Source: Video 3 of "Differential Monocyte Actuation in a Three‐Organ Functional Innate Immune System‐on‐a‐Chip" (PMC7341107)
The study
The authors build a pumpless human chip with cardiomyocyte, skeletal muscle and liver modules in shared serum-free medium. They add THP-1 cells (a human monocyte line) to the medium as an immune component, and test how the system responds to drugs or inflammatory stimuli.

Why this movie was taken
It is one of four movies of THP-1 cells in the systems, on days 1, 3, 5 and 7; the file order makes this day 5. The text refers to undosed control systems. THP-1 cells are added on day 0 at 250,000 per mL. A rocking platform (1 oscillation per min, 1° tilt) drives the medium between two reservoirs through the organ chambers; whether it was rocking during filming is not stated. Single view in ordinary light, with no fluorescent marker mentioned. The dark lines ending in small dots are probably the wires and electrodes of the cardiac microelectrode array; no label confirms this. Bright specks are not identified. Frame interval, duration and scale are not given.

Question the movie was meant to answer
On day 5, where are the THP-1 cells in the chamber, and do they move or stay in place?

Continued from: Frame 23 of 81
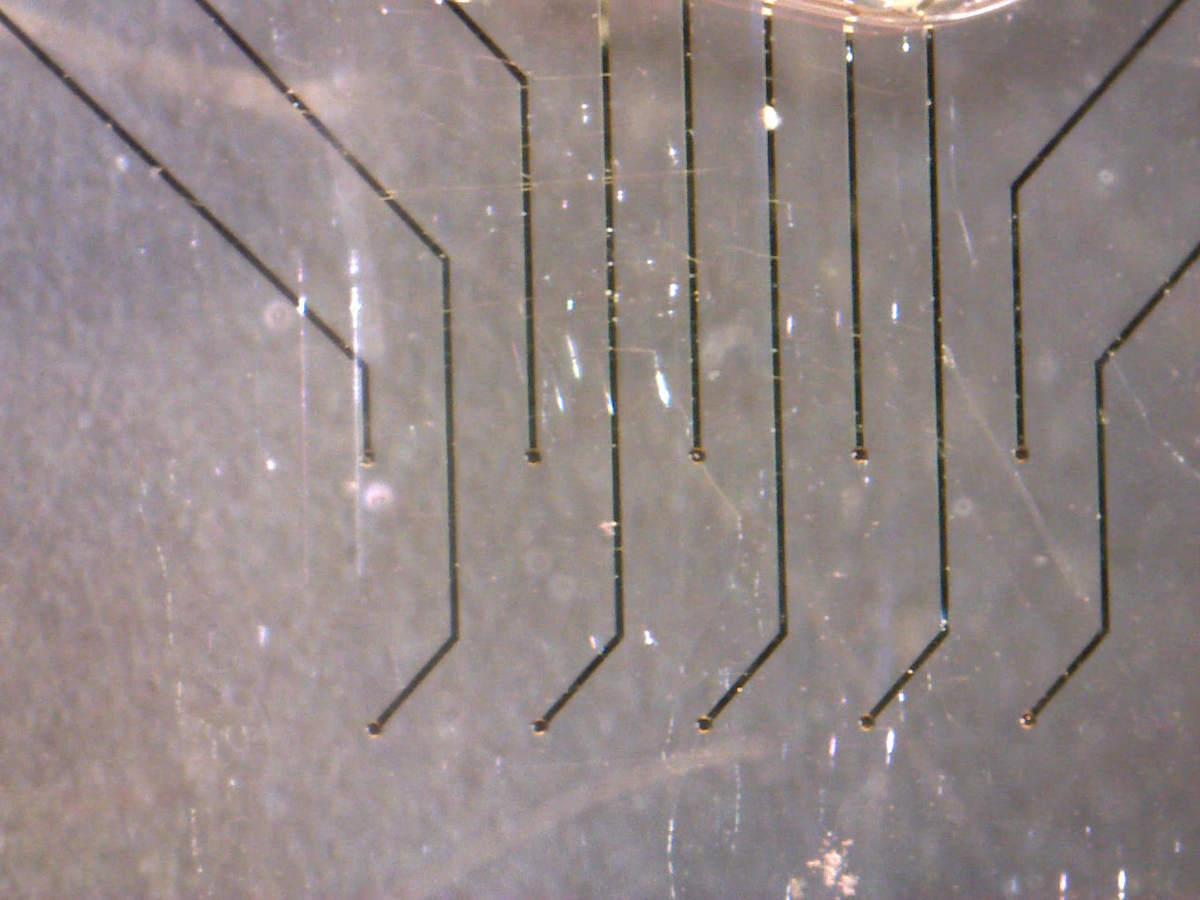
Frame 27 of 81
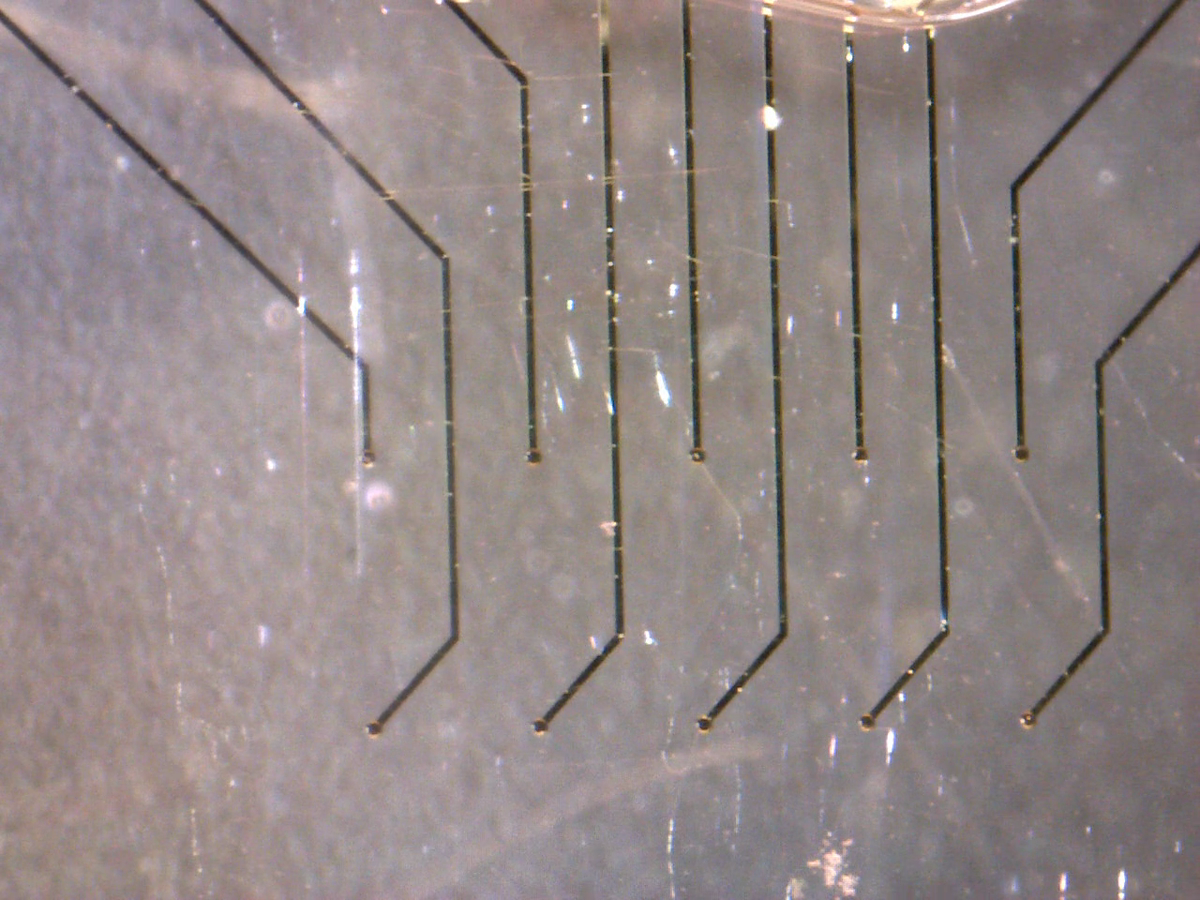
The flow carries a second large particle across the outermost lead at the far end of the array, so large loose objects travel there too. This object approaches from outside the array, shines over the slanted metal for a few frames and fades again beyond it, in the same sideways direction as everything else. The first large particle continues toward the outermost long lead on the opposite side and reaches the oblique fixed mark beside it. Its steps are shorter than a few frames ago, now about one-twelfth of the lead spacing, so it is slowing gently rather than stopping and restarting. A THP-1 aggregate and debris remain equally possible for both.

Probable single THP-1 cells also keep exchanging. The cell that had crossed just below the outermost lead's bend is lost beyond its far edge. By the end, another bright point has appeared high on the neighbouring short lead, where the metal makes it easier to see.

Many lead points, the smaller pale particles and the lower clump hold position, so there is no sign that the flow is mobilizing the retained fraction.

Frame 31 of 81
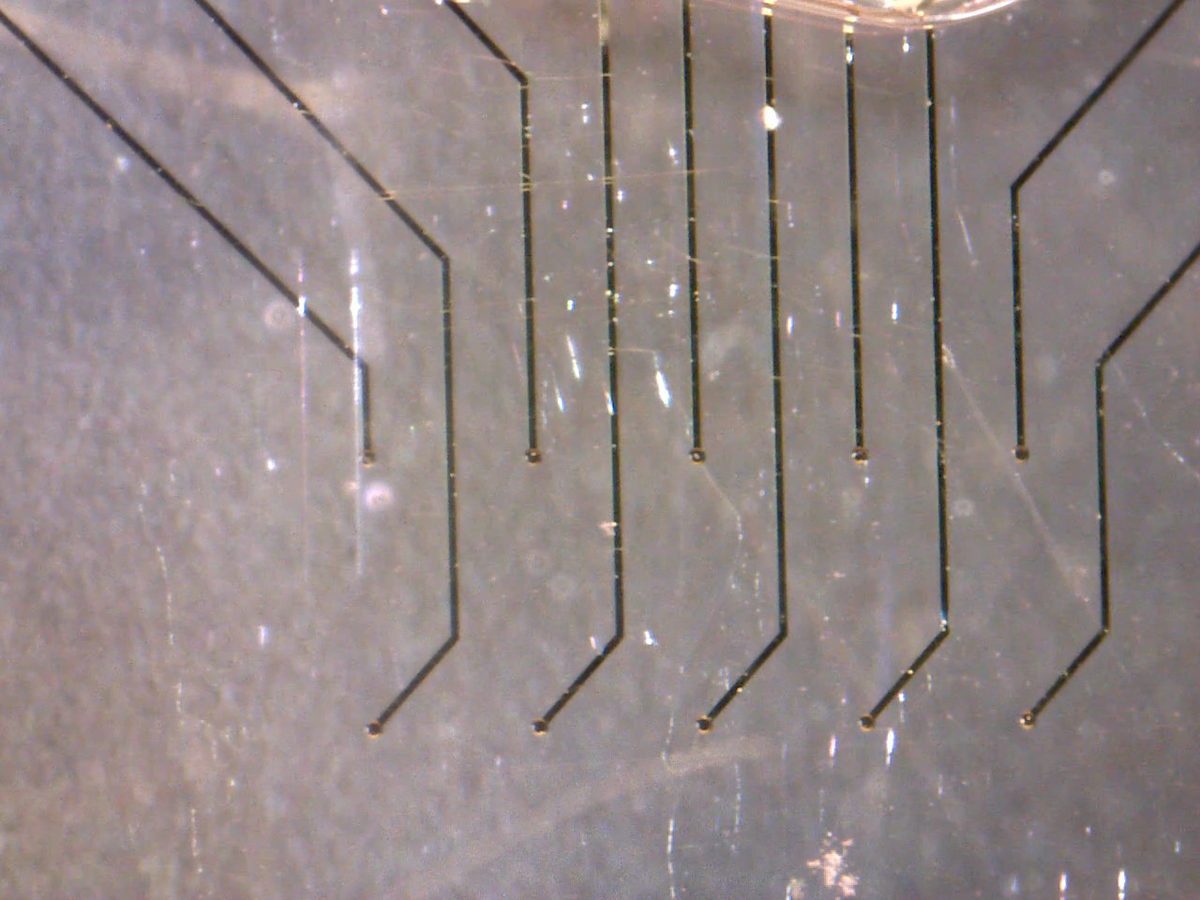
Several separate objects share one drift, so the medium is carrying the day-5 suspended population as a whole. The bright point high on the short lead beside the outermost long lead shifts to the far edge of the metal and is lost. Its path leads back to a point seen crossing the previous long lead around frame 13, so one probable THP-1 cell has been carried over two electrode leads without being held. Others shift the same way on the next short lead and just below the outermost lead's bend, and both have vanished or faded by the end. The one on the short lead had already crossed a long lead around frame 11. A further point appears late on the long lead between the two short leads.

The larger pale particle makes similar advances beside the outermost lead. It and the bright point seem to pause together at the start only because a picture is repeated there; the flow itself does not stop.

Fixed points, including one midway along the outermost lead, and the smaller pale particle remain in place.

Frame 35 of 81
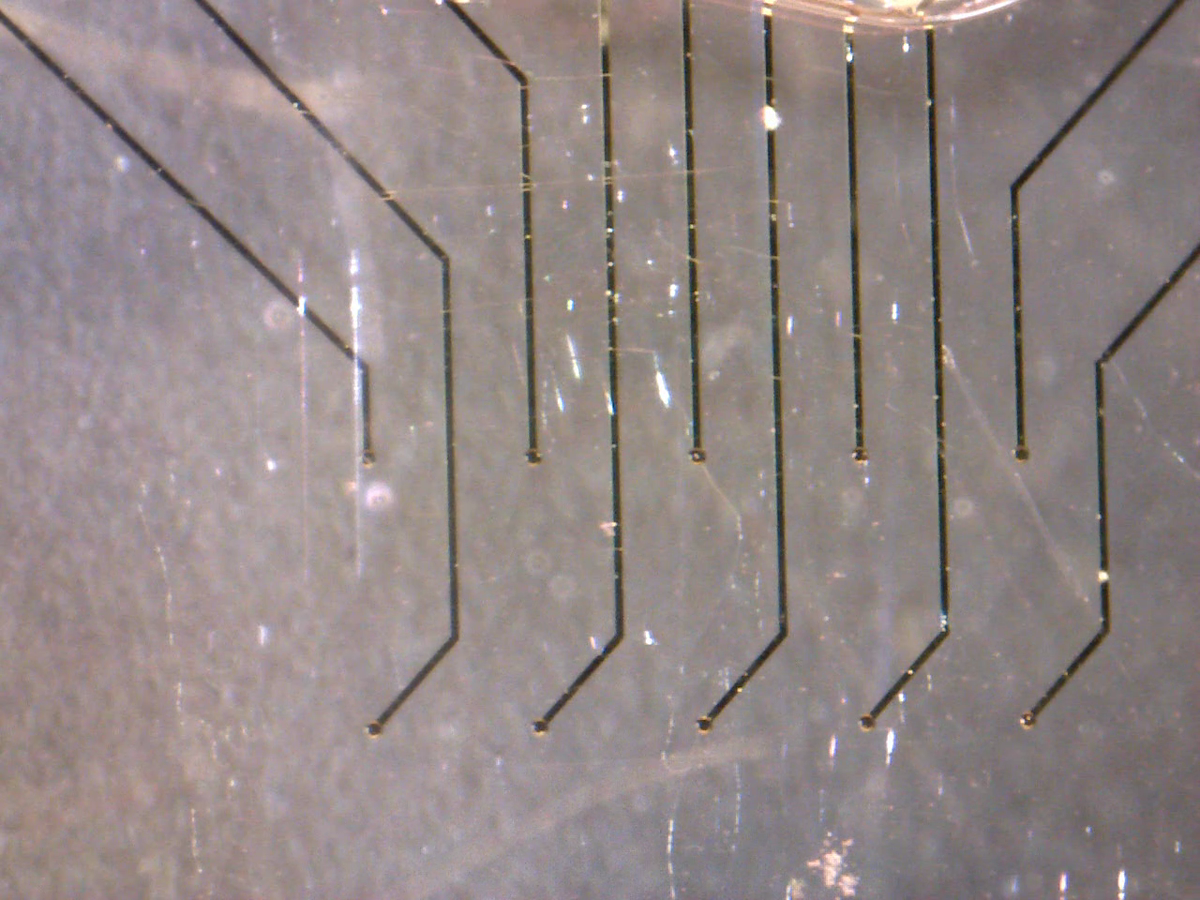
The medium has now carried the larger pale particle, a possible THP-1 aggregate or debris, onto the outermost long lead, so it remains unattached after crossing a whole gap between leads. It is faint beside the oblique mark at first, draws up to the lead's inner edge, and shines strongly over the metal only at the end. The same brightening occurred at the previous lead, which supports contrast with the dark metal rather than a change in the particle itself. Whether it passes again or catches cannot be told from this one frame over the lead.

Probable single THP-1 cells continue to arrive: by the end, one shows high on a long lead and another low on a neighbouring short lead, though their paths are too brief to follow. The smaller pale particles, lower clump and many lead points hold position, so retained material still coexists with the drifting population, and nothing shows that it is adherent.

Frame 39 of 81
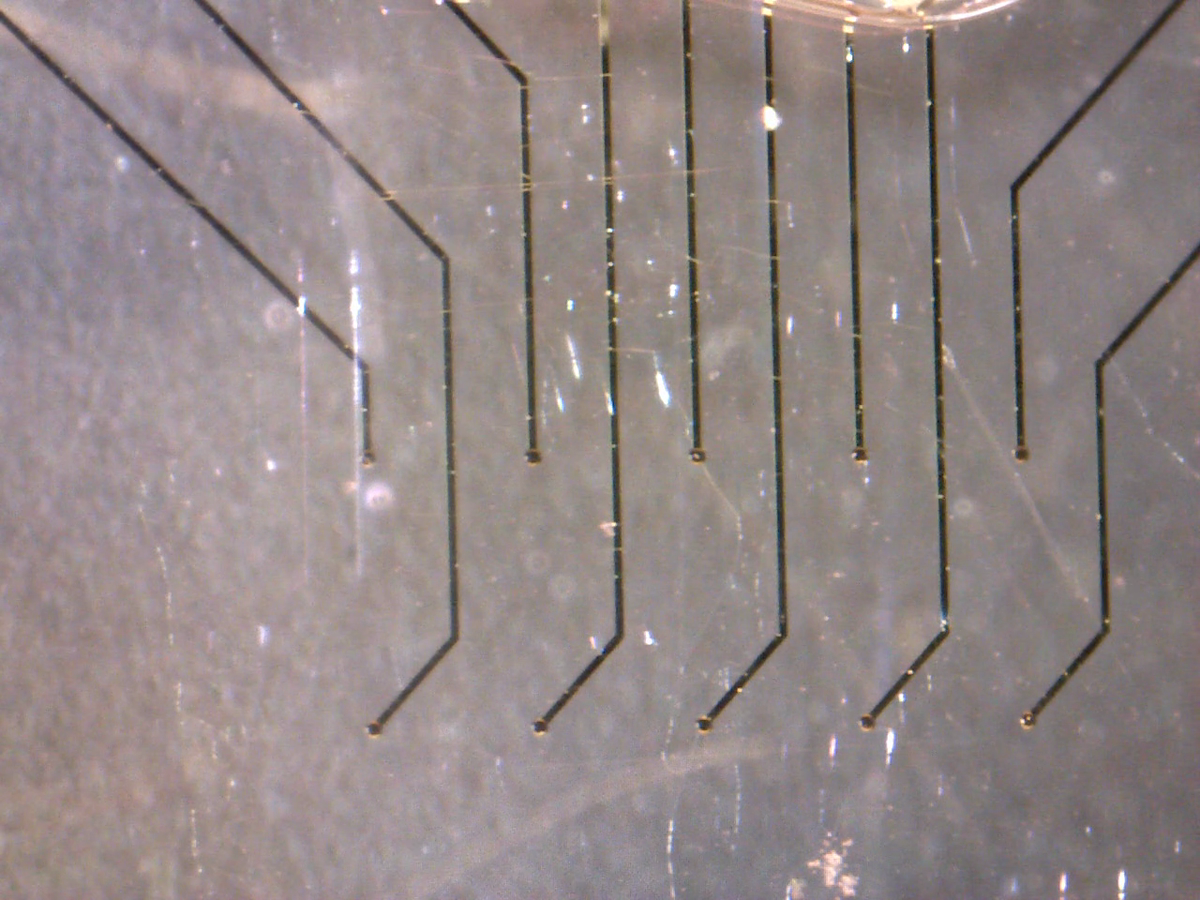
The flow carries the larger pale particle clear of the outermost long lead, which answers the question left open: it passes rather than catches. It starts over the metal, reaches the outer edge within two frames, and is well beyond it by the end, moving about as fast as it did before the lead. It dims again once off the lead, as it did at the previous crossing. Two passages without arrest make adhesion to the electrode metal unlikely for this object, although it may still be debris rather than a THP-1 aggregate.

A smaller bright point, probably a single THP-1 cell, becomes evident on the neighbouring long lead, above the upper end of the oblique mark, and shifts across it in the same direction. The same object crossed the short lead before it around frame 14, so it too has passed one electrode lead and is passing another.

The smaller pale particles, lower clump and many lead points remain in place, so the retained fraction is unchanged and its adhesion still untested.

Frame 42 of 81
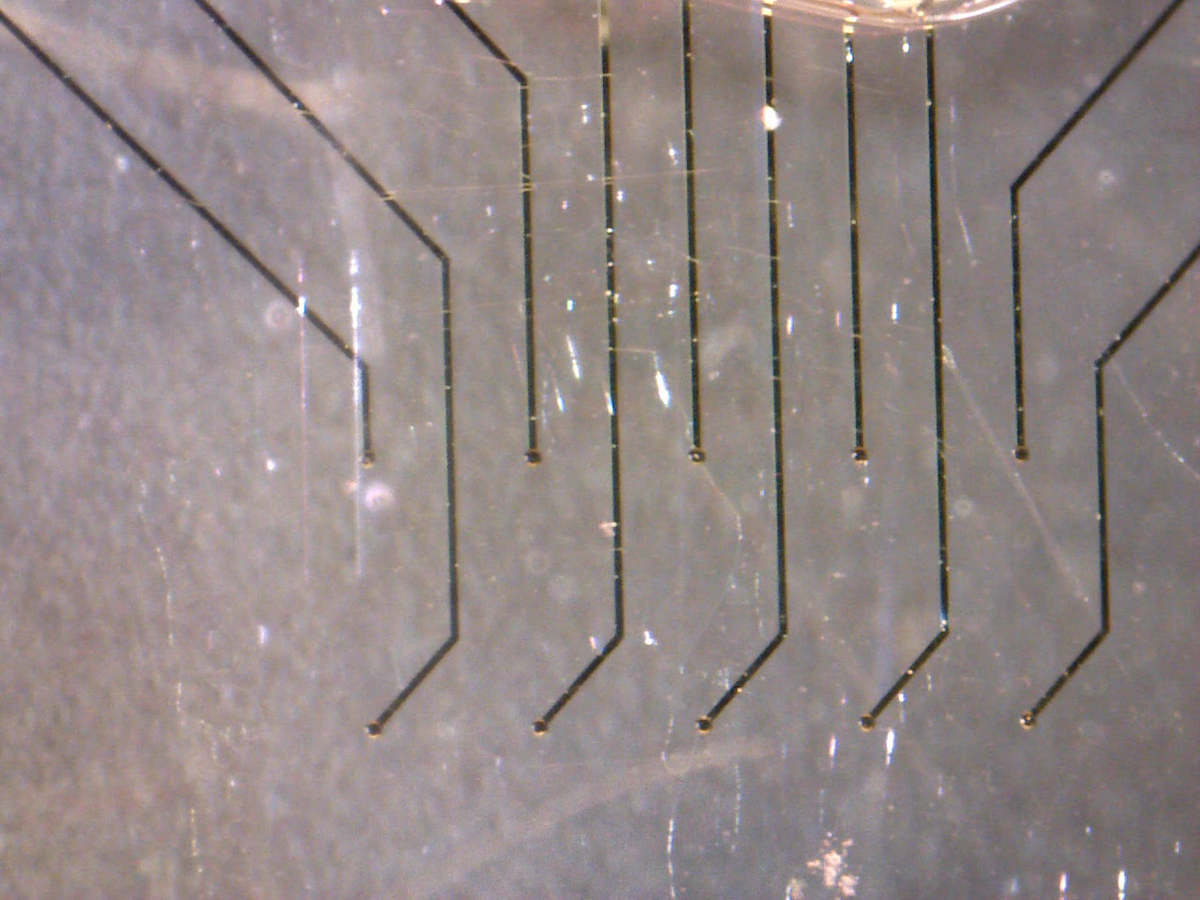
The flow keeps moving the suspended population without reversing. The larger pale particle, now beyond the outermost long lead, moves steadily away from the metal, by about one-twelfth of the lead spacing per frame. It is neither drawn back nor held, so nothing suggests capture by the lead. It moves more slowly than in the first gap, and the small points are slower than at the start as well, so the flow is weakening across the chamber.

Probable single THP-1 cells are still passing the electrodes. The bright point above the oblique mark on the neighbouring long lead disappears after the first step. Lower on that lead, another brightens with a slight shift in the drift direction, then is lost. A point that becomes evident high on the adjacent short lead is still there at the end, but it has edged across the metal in the drift direction, so slow transport fits better than settling.

The lower clump and many lead points remain fixed. No spreading or crawling is resolved, so the retained fraction gives no evidence of a macrophage-like change.

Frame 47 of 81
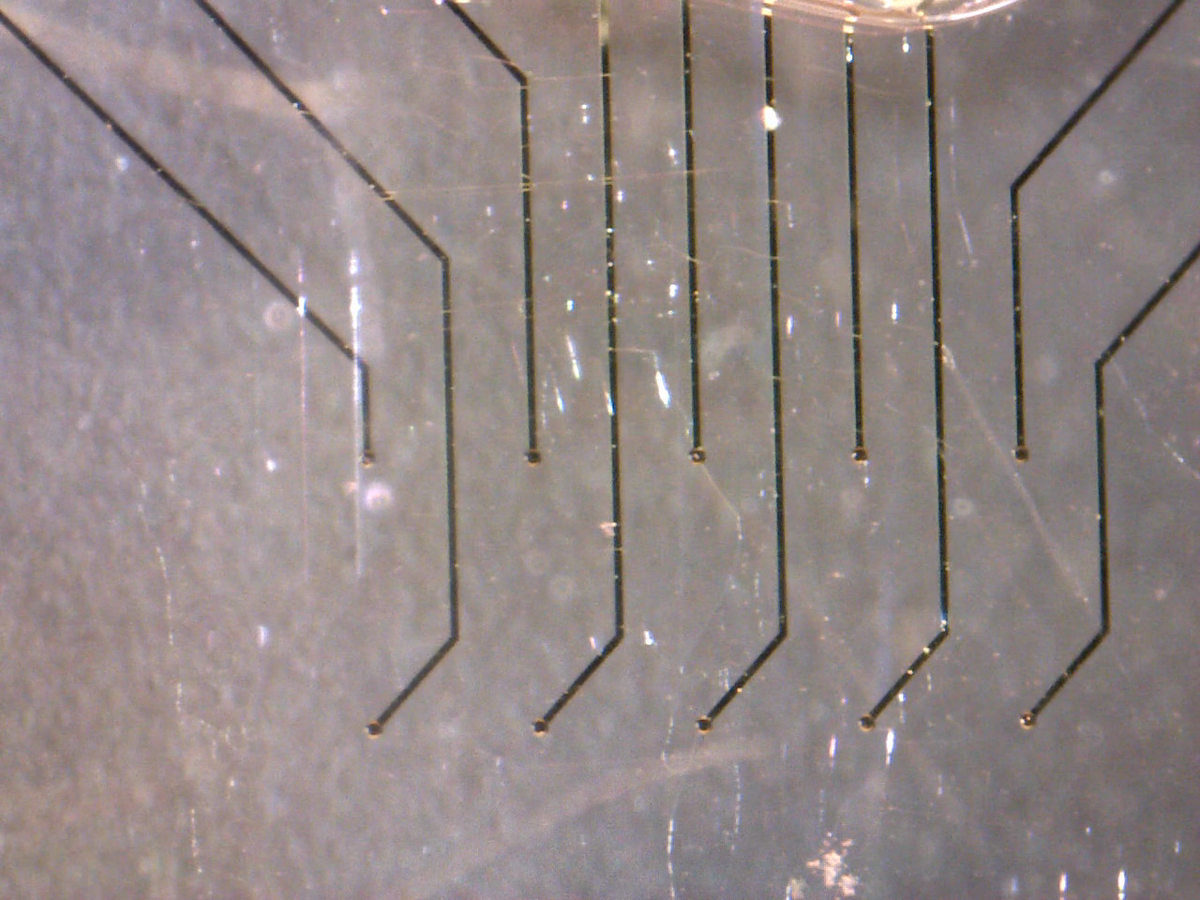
The medium is still carrying unattached material away from the electrodes. The larger pale particle moves farther beyond the outermost long lead in the same sideways direction, in even steps of about one-fifteenth of the lead spacing. It has not returned to the metal, which supports passive drift rather than delayed capture, though it could still be debris rather than a THP-1 aggregate.

Smaller points, probably single THP-1 cells, keep turning over on the dark metal. One edges along its course over the slanted part of the outermost long lead, above the bend. By the end, another is evident on the angled segment of the neighbouring long lead, just below its bend, while a point lower on that segment remains nearby. The new arrival is too brief to give a path, and neither point on that segment shows resolvable spreading.

The point midway along the outermost lead and the lower clump stay fixed throughout. The same weakening flow therefore moves some objects and leaves others in place, but whether the latter are settled cells, adherent cells or surface marks remains undecided.

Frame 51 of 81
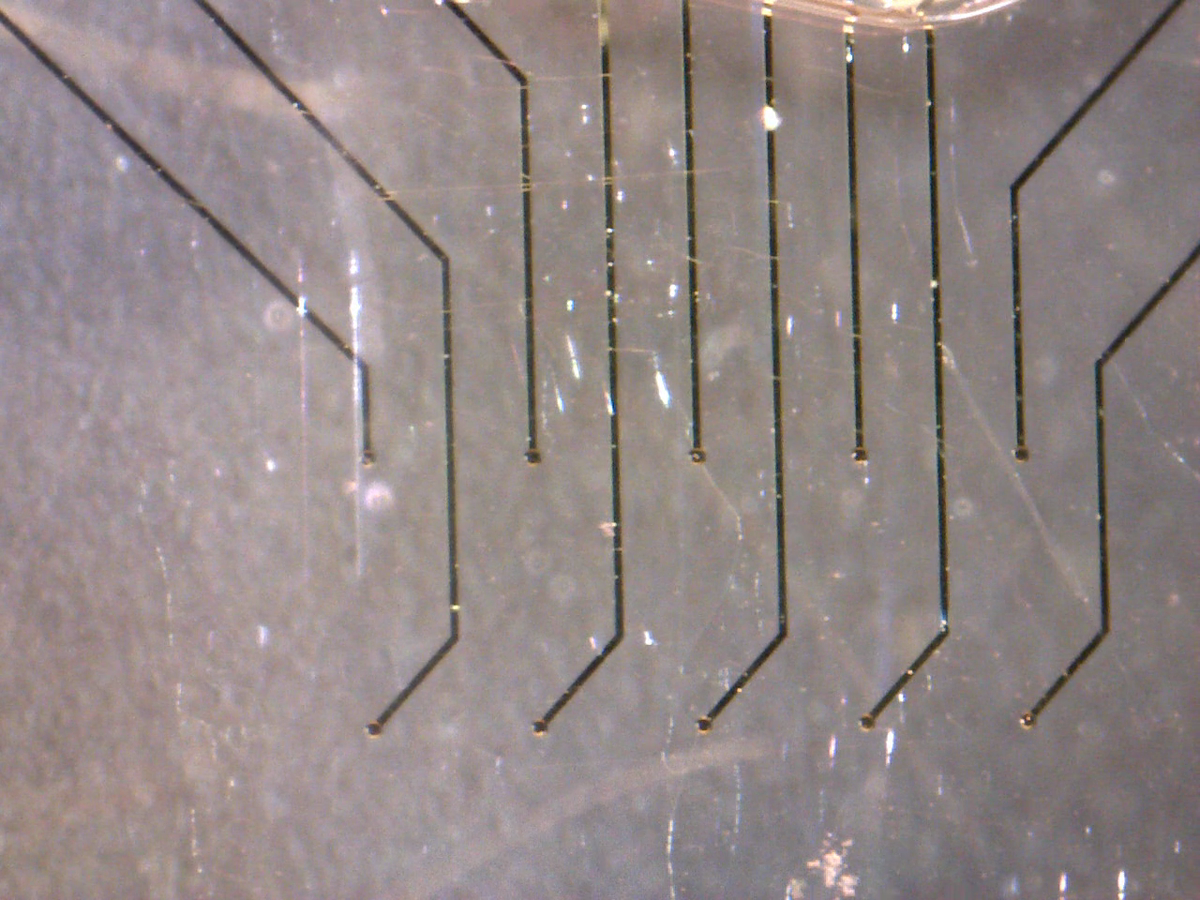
The same drift now shows on opposite sides of the electrode array, so the flow carries suspended material across the chamber rather than in one local stream. On the long lead next to the outermost one, a bright point, probably a single THP-1 cell, approaches from the inner side as a faint speck and shines over the metal. Its path runs back unbroken to the points seen on the short lead around frame 30 and on the long lead before it around frame 11, so this one object is now crossing its third lead. At the far end of the array, another brightens on a long lead just above its lower bend and shifts slightly in the same direction.

The point just below the bend of the neighbouring lead moves to the far edge and dims. It was therefore passing rather than attached, whereas the point lower on that segment stays put. The larger pale particle keeps moving away from the metal in even but shorter steps, so the flow is weaker than before and has not reversed. The midway point and lower clump remain fixed, leaving the retained fraction unresolved.

